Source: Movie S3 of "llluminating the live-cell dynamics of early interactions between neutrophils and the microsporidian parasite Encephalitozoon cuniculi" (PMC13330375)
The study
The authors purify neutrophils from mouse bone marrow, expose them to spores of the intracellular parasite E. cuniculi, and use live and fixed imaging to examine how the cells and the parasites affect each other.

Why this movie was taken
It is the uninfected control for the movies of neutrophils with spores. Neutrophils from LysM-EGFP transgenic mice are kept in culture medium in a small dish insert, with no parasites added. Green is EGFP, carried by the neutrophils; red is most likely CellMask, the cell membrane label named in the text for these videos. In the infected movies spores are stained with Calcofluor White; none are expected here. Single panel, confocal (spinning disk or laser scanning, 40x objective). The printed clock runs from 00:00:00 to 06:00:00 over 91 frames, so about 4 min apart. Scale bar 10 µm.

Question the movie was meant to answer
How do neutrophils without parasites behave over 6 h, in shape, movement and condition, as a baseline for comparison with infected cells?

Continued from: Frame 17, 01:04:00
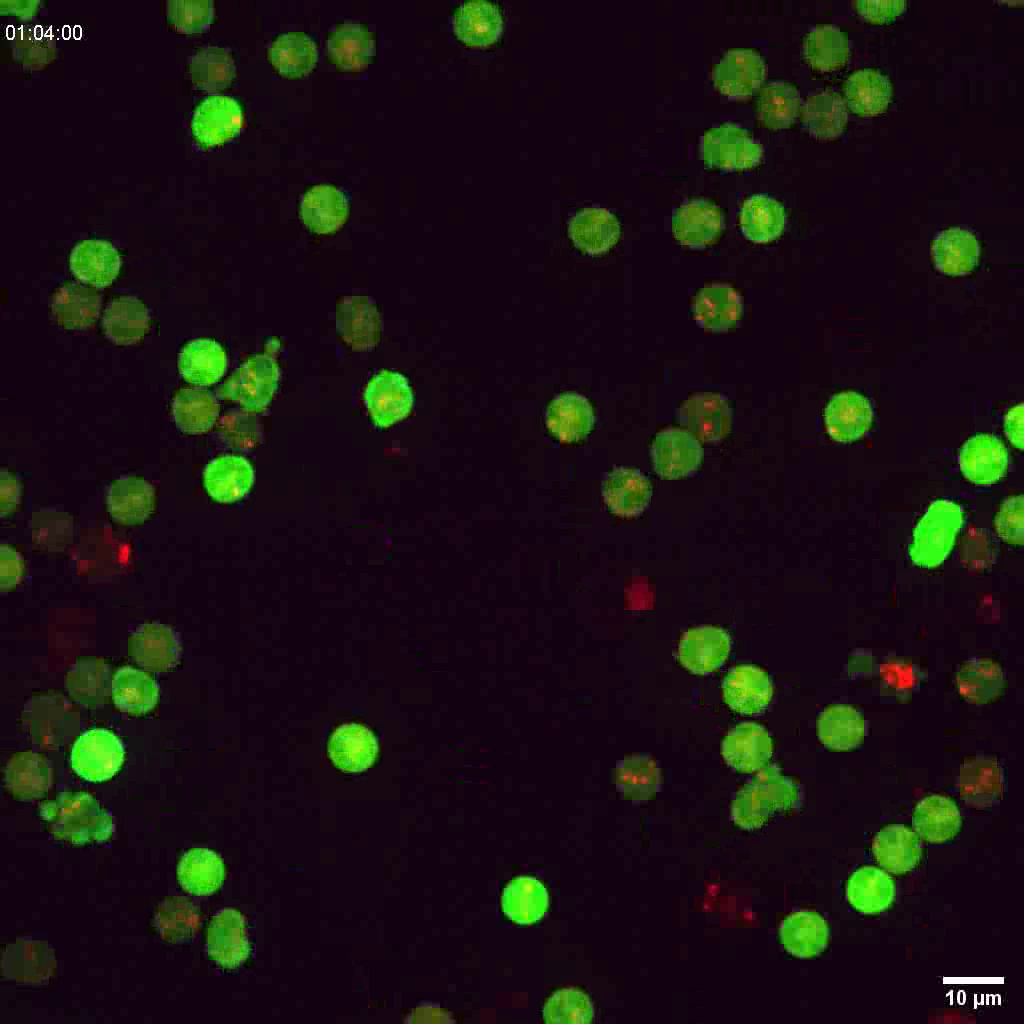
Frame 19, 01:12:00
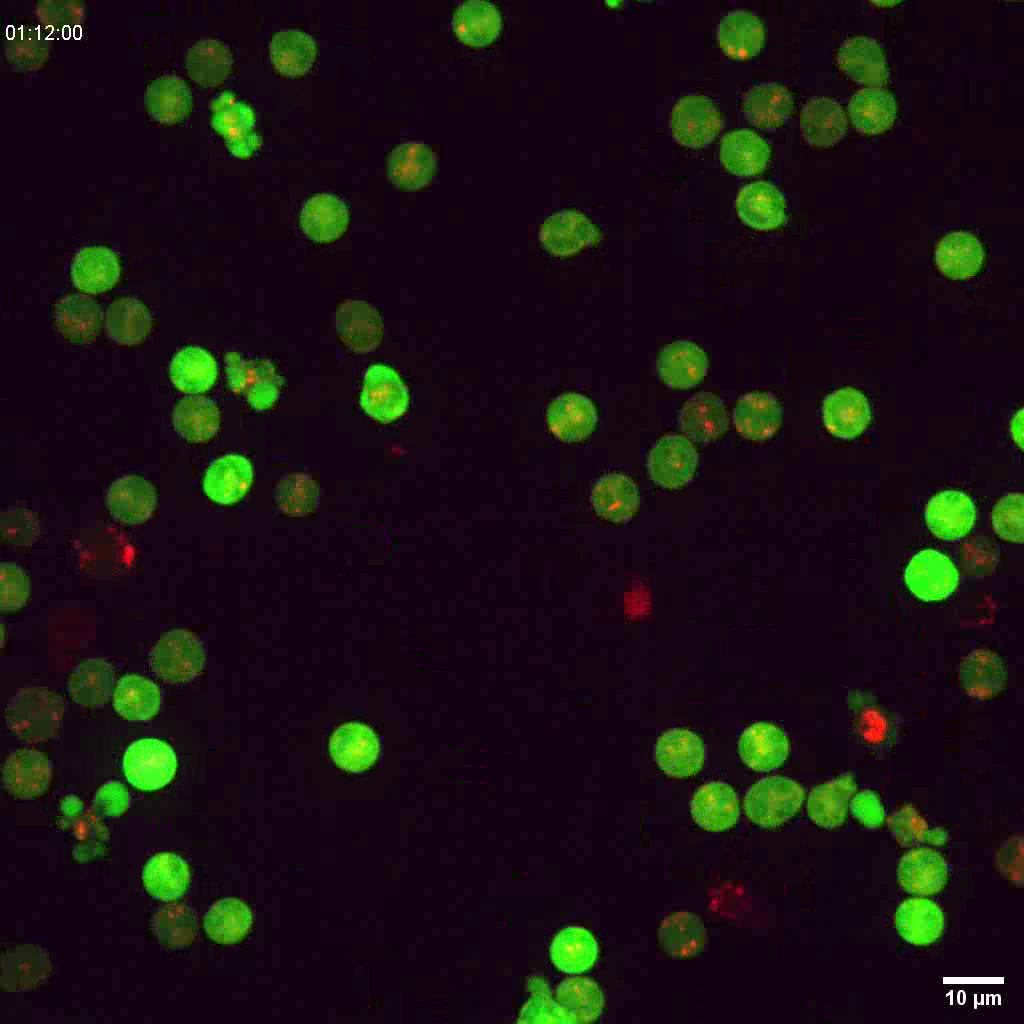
Several neutrophils are now breaking down by blebbing within minutes of each other, which looks like apoptosis without any parasite. The lower-left rosette separates by 01:08 into a dye-rich, EGFP-poor core and EGFP-filled bulbs, and by 01:12 one bulb lies clear of the core; this makes apoptosis likelier than the reversible blebbing I left open. The left group's active cell goes from stalked bulb to lobed column to rosette. A bright, nearly round cell at upper left extends a thin beaded strand by 01:08, then becomes a lobed body. At lower right, a cell with only a pointed corner becomes a dye-rich body flanked by EGFP bulbs between 01:08 and 01:12. Contraction probably squeezes cytosol into sealed blebs, leaving organelles and nucleus in the core; in other cells, caspase-activated ROCK1 drives this.

Other shape changes reverse: the elongated cell near the right edge rounds up, and the lobed cell below the central chain becomes a smooth oval.

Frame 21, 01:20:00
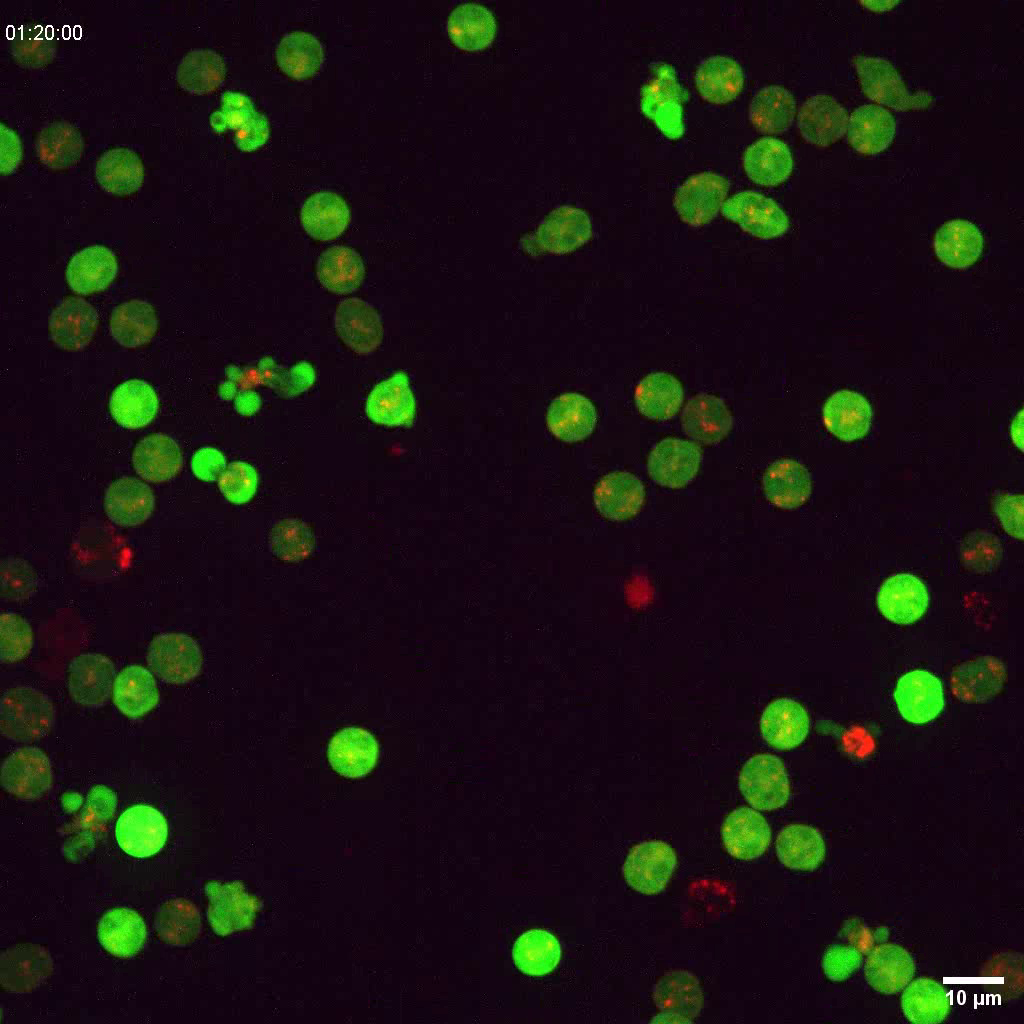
Apoptosis-like breakdown is spreading to more neutrophils, still without parasites. At lower left, a round cell turns slightly irregular by 01:16, then becomes an EGFP-filled rosette by 01:20. A smooth bright cell below the left group divides within 4 minutes into two necked lobes, a dye-poor EGFP bulb and a body that keeps the dye spots. This is probably cytosol squeezed from the organelle-rich part, and whether it is reversible remains open. The left group's earlier rosette advances further, strung out by 01:20 into a dye-rich core and bulbs spanning about 16 µm. EGFP still fills these bulbs, so fragmentation precedes leakage. The lower-right rosette is carried downward with a bright, dye-poor body still attached, which may be one of its own bulbs.

Polarity continues in others: at upper right, a rounded cell extends a thin tail between 01:16 and 01:20, while the isolated cell to its left loses its point and later protrudes on the opposite side. The bright cell right of the left group grows corners almost in place, without blebbing.

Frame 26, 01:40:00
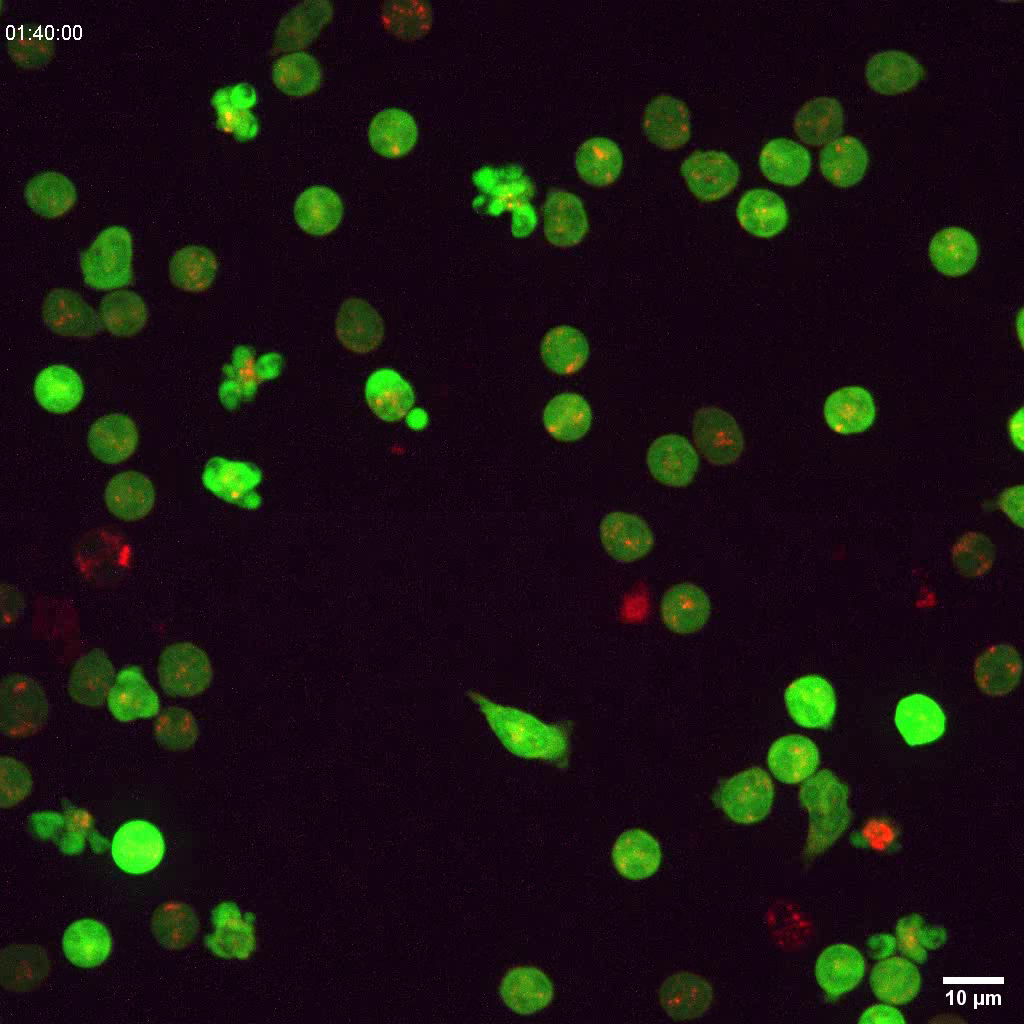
Resting neutrophils can still mount full polarity while their neighbours die, so 100 minutes in culture has not abolished motility. The lone sphere near the middle of the field turns angular by 01:28, then crawls about 12 µm with a trailing tail by 01:32. It next changes course, ending about 28 µm from its resting place and stretched to about 20 µm including its tail, broad end leading and thin tail behind. Actin-driven protrusion with myosin pulling in the rear fits. A round cell in the lower-right chain likewise spreads between 01:32 and 01:36 and has a tapered tail by 01:40. The upper-right tailed cell, by contrast, retracts its tail by 01:24.

Blebbing also continues. The irregular upper-right body opens into a rosette by 01:24 and is then carried leftward. The bright cell with corners, right of the left group, now has a round, dye-poor EGFP bulb beside it, probably a bleb. The necked pair below the left group changes into one compact, lobed body, so that separation may be partly reversible.

The upper-left and left-group rosettes have kept EGFP for about 28 minutes, so their membranes probably remain sealed.

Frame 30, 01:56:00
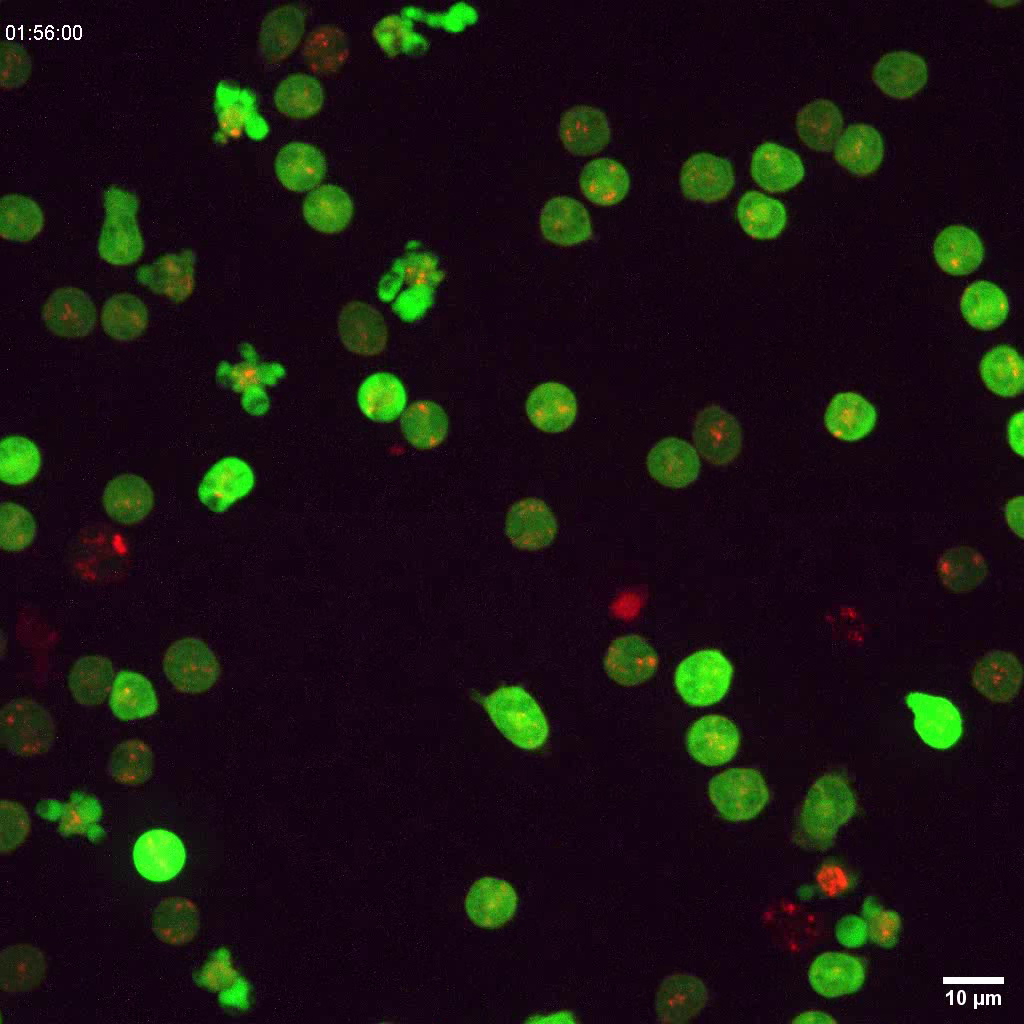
A polarised neutrophil here repeatedly swaps its front and rear, so it stays motile without getting anywhere. The mid-field cell moves about 7 µm back toward its former tail by 01:44, now trailing a tail on the opposite side. It spreads at 01:48, has points at both ends at 01:52, then shortens with a small tail again on its original side. With no chemoattractant added, competing actin fronts probably take turns dominating. The lower-right tailed cell likewise spreads into a fan, then becomes an oval with faint ruffles.

Blebbing is also proving reversible. The necked cell below the left group smooths into an oval, which answers what was left open at 01:20: necking can be undone. The bright cell to its upper right loses its bulb by 01:52, probably by reabsorption, though detachment is possible.

At upper left, meanwhile, a round cell turns triangular by 01:48, then knobbly by 01:56, possibly early blebbing. The older left-group and upper-left rosettes still hold EGFP after about 44 minutes.

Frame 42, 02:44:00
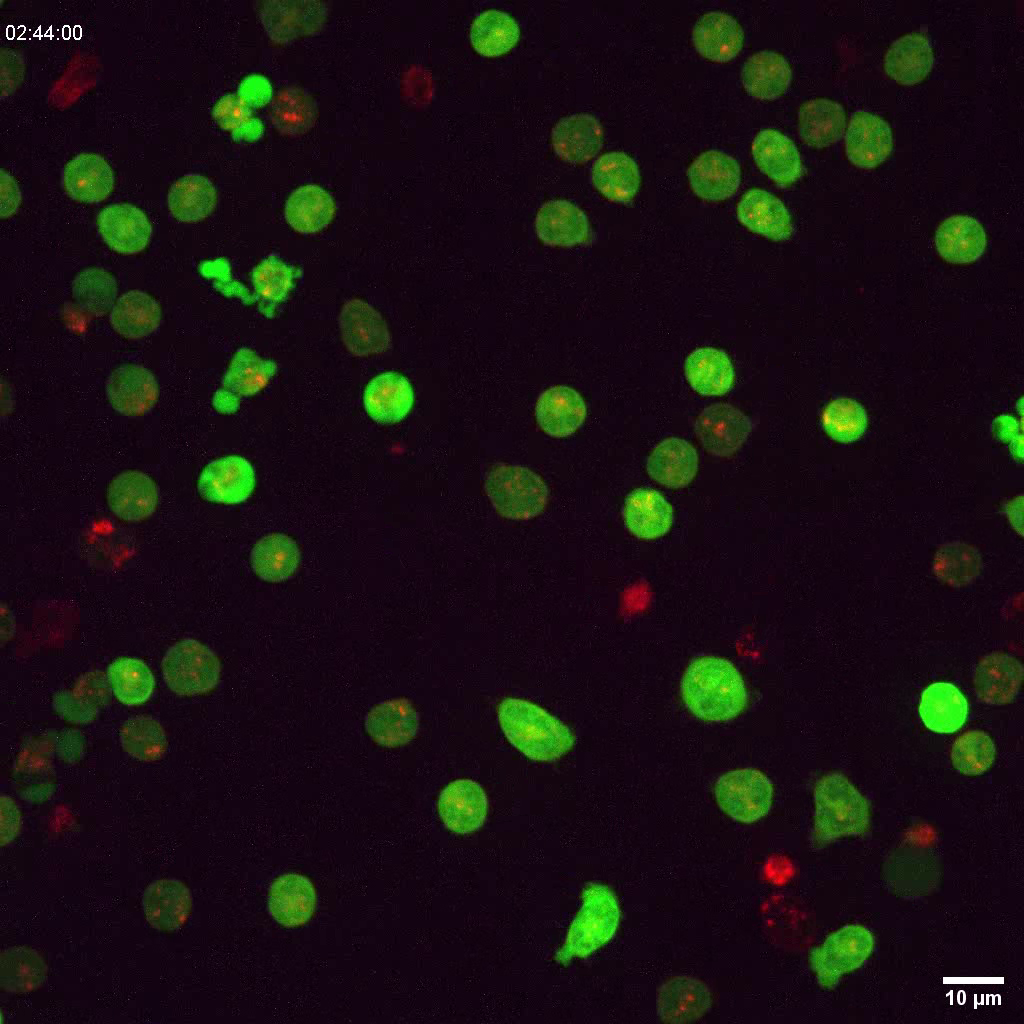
Several apoptosis-like neutrophils now lose their cytosol, fitting secondary necrosis, when uncleared blebbed cells lose membrane integrity. The lower-left cell has the fullest history: it crawled from 00:32, was a rosette by 01:04, and by 02:28 its bulbs have merged into a swollen oval. The oval still holds EGFP at 02:36, yet by 02:40 only a dye-labelled remnant lies there. The lower-right rosette likewise merges into a smooth sphere by 02:16, then goes from bright at 02:40 to a faint balloon beside its dye-rich part at 02:44. At the top, a cell with a beaded strand is bright at 02:28, a faint balloon at 02:32 and a ghost by 02:36. Water entry probably inflates and merges the bulbs before the membrane fails within minutes. The upper-left rosette, still bright after about 90 minutes, shows that timing varies.

Blebbing again reverses elsewhere. The knobbly upper-left cell is rounded by 02:04, so it was not committed to death, and the brightest left-central cell necks around 02:12–02:20, then rounds.

The mid-field neutrophil stays elongated but ends only about 4 µm away. A newly entered cell below it also elongates and reorients locally, so actin remodelling continues without sustained directional migration.

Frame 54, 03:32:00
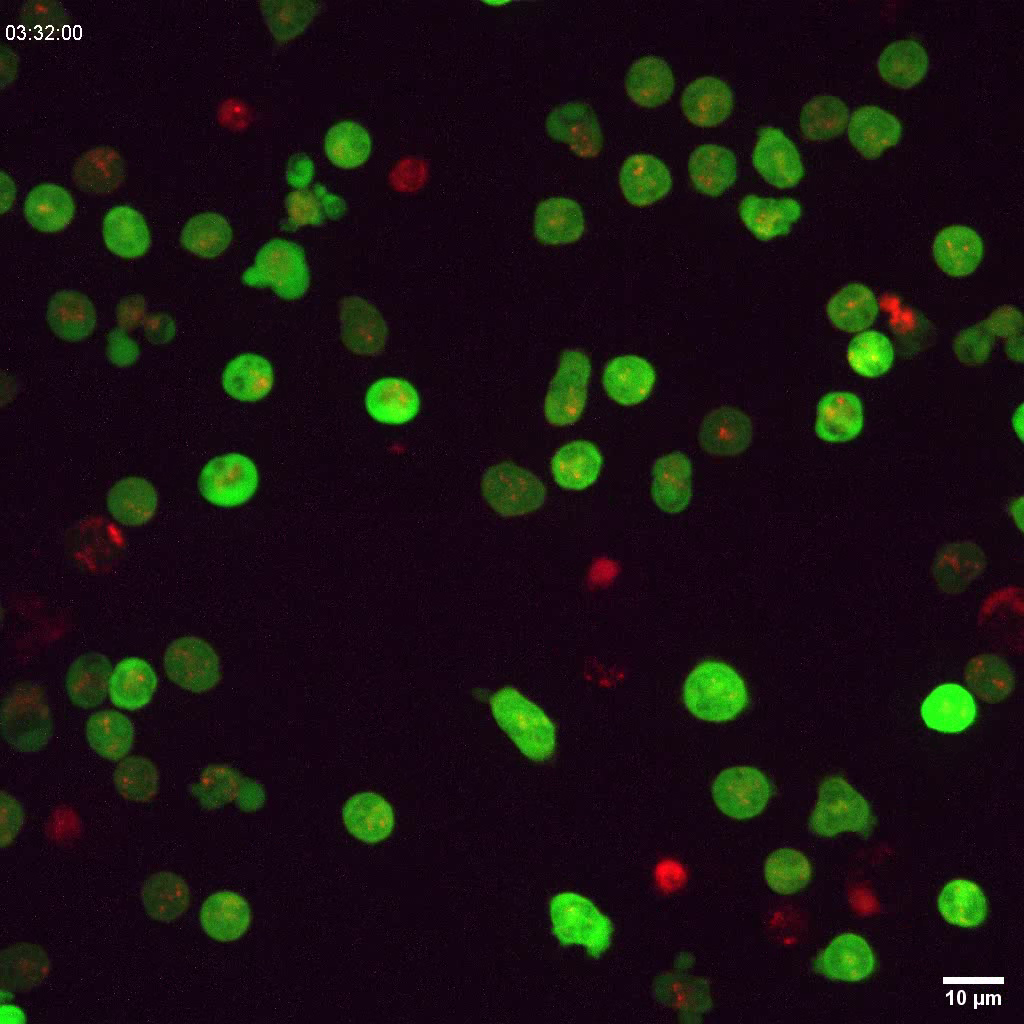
Cell fate is diverging: some blebbing neutrophils round up again, while others lose their cytosol. The left group's rosette, broken into bulbs since 01:12, draws them in after 02:36 and from about 03:12 is a nearly smooth sphere about 8.6 µm across with steady EGFP. So a rosette alone was too weak a sign of committed apoptosis in my earlier notes; cortical repair and bleb retraction probably explain this recovery. Another cell near the centre separates EGFP-filled cytosol from its dye spots by 03:08, becomes oval, then necks again.

By contrast, a smooth upper-left sphere turns ragged by 02:52 and by 02:56 is a dye-rich core with scattered EGFP bulbs, still present at 03:32. The rosette above it merges its bulbs into one swollen mass by 03:12, and by 03:16 only a compact dye-labelled body remains, about two hours after it first blebbed. The lower-right balloon is gone by 02:48, leaving its remnant. Both fit secondary necrosis, so merging of bulbs can precede rupture as well as recovery. New lobing appears at lower left and bottom.

The mid-field cell keeps its elongated shape almost in place, so polarity still brings little travel.

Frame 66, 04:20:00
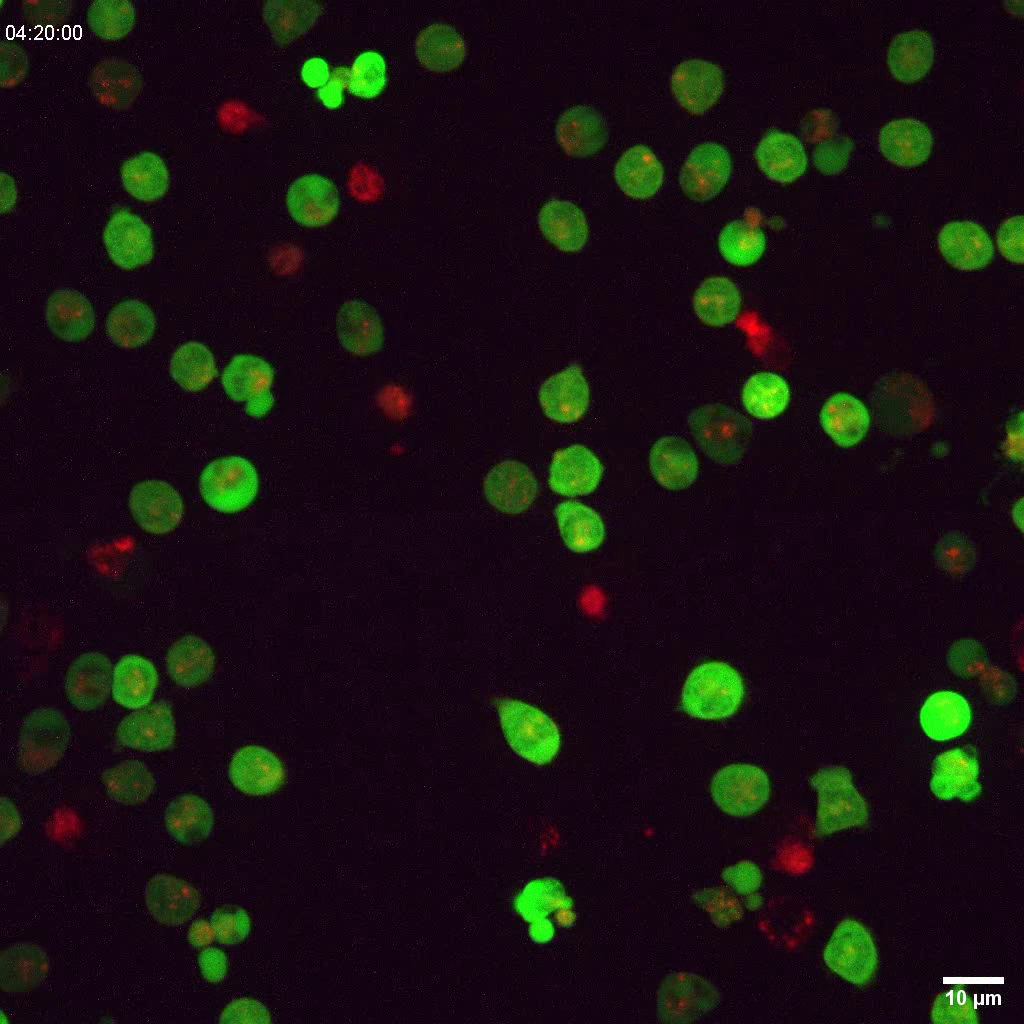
Sudden lysis is now reaching neutrophils that blebbed earlier, including one that had looked smooth for well over an hour. The bright, stationary left-centre cell, which necked around 02:12–02:20, stays smooth and widens from about 8.8 to 9.5 µm by 04:00 with its total EGFP unchanged. By 04:04 only an EGFP-poor, dye-labelled body occupies its exact place. Water entry and then rupture within 4 minutes would fit; the pathway is unknown. The long-lived rosette with a beaded strand merges its bulbs by 03:32, is a faint balloon at 03:36 and a ghost by 03:40. A swollen cell near the right edge instead fades over about half an hour, suggesting slower leakage.

Blebbing still does not show which way a cell will go. The upper-left cell fragmented since 02:56 gathers its bulbs into two lobes by 03:44 and is one smooth sphere by 03:52. The brightest cell at right is knobbly at 03:40, round at 03:48, a chain of bulbs at 04:04 and smooth again by 04:20, so cortical contraction and repair probably alternate. Elsewhere intact cells at top, bottom-centre and lower left become clusters of EGFP-filled bulbs, their membranes apparently sealed.

The mid-field cell tapers into a teardrop, still nearly stationary.

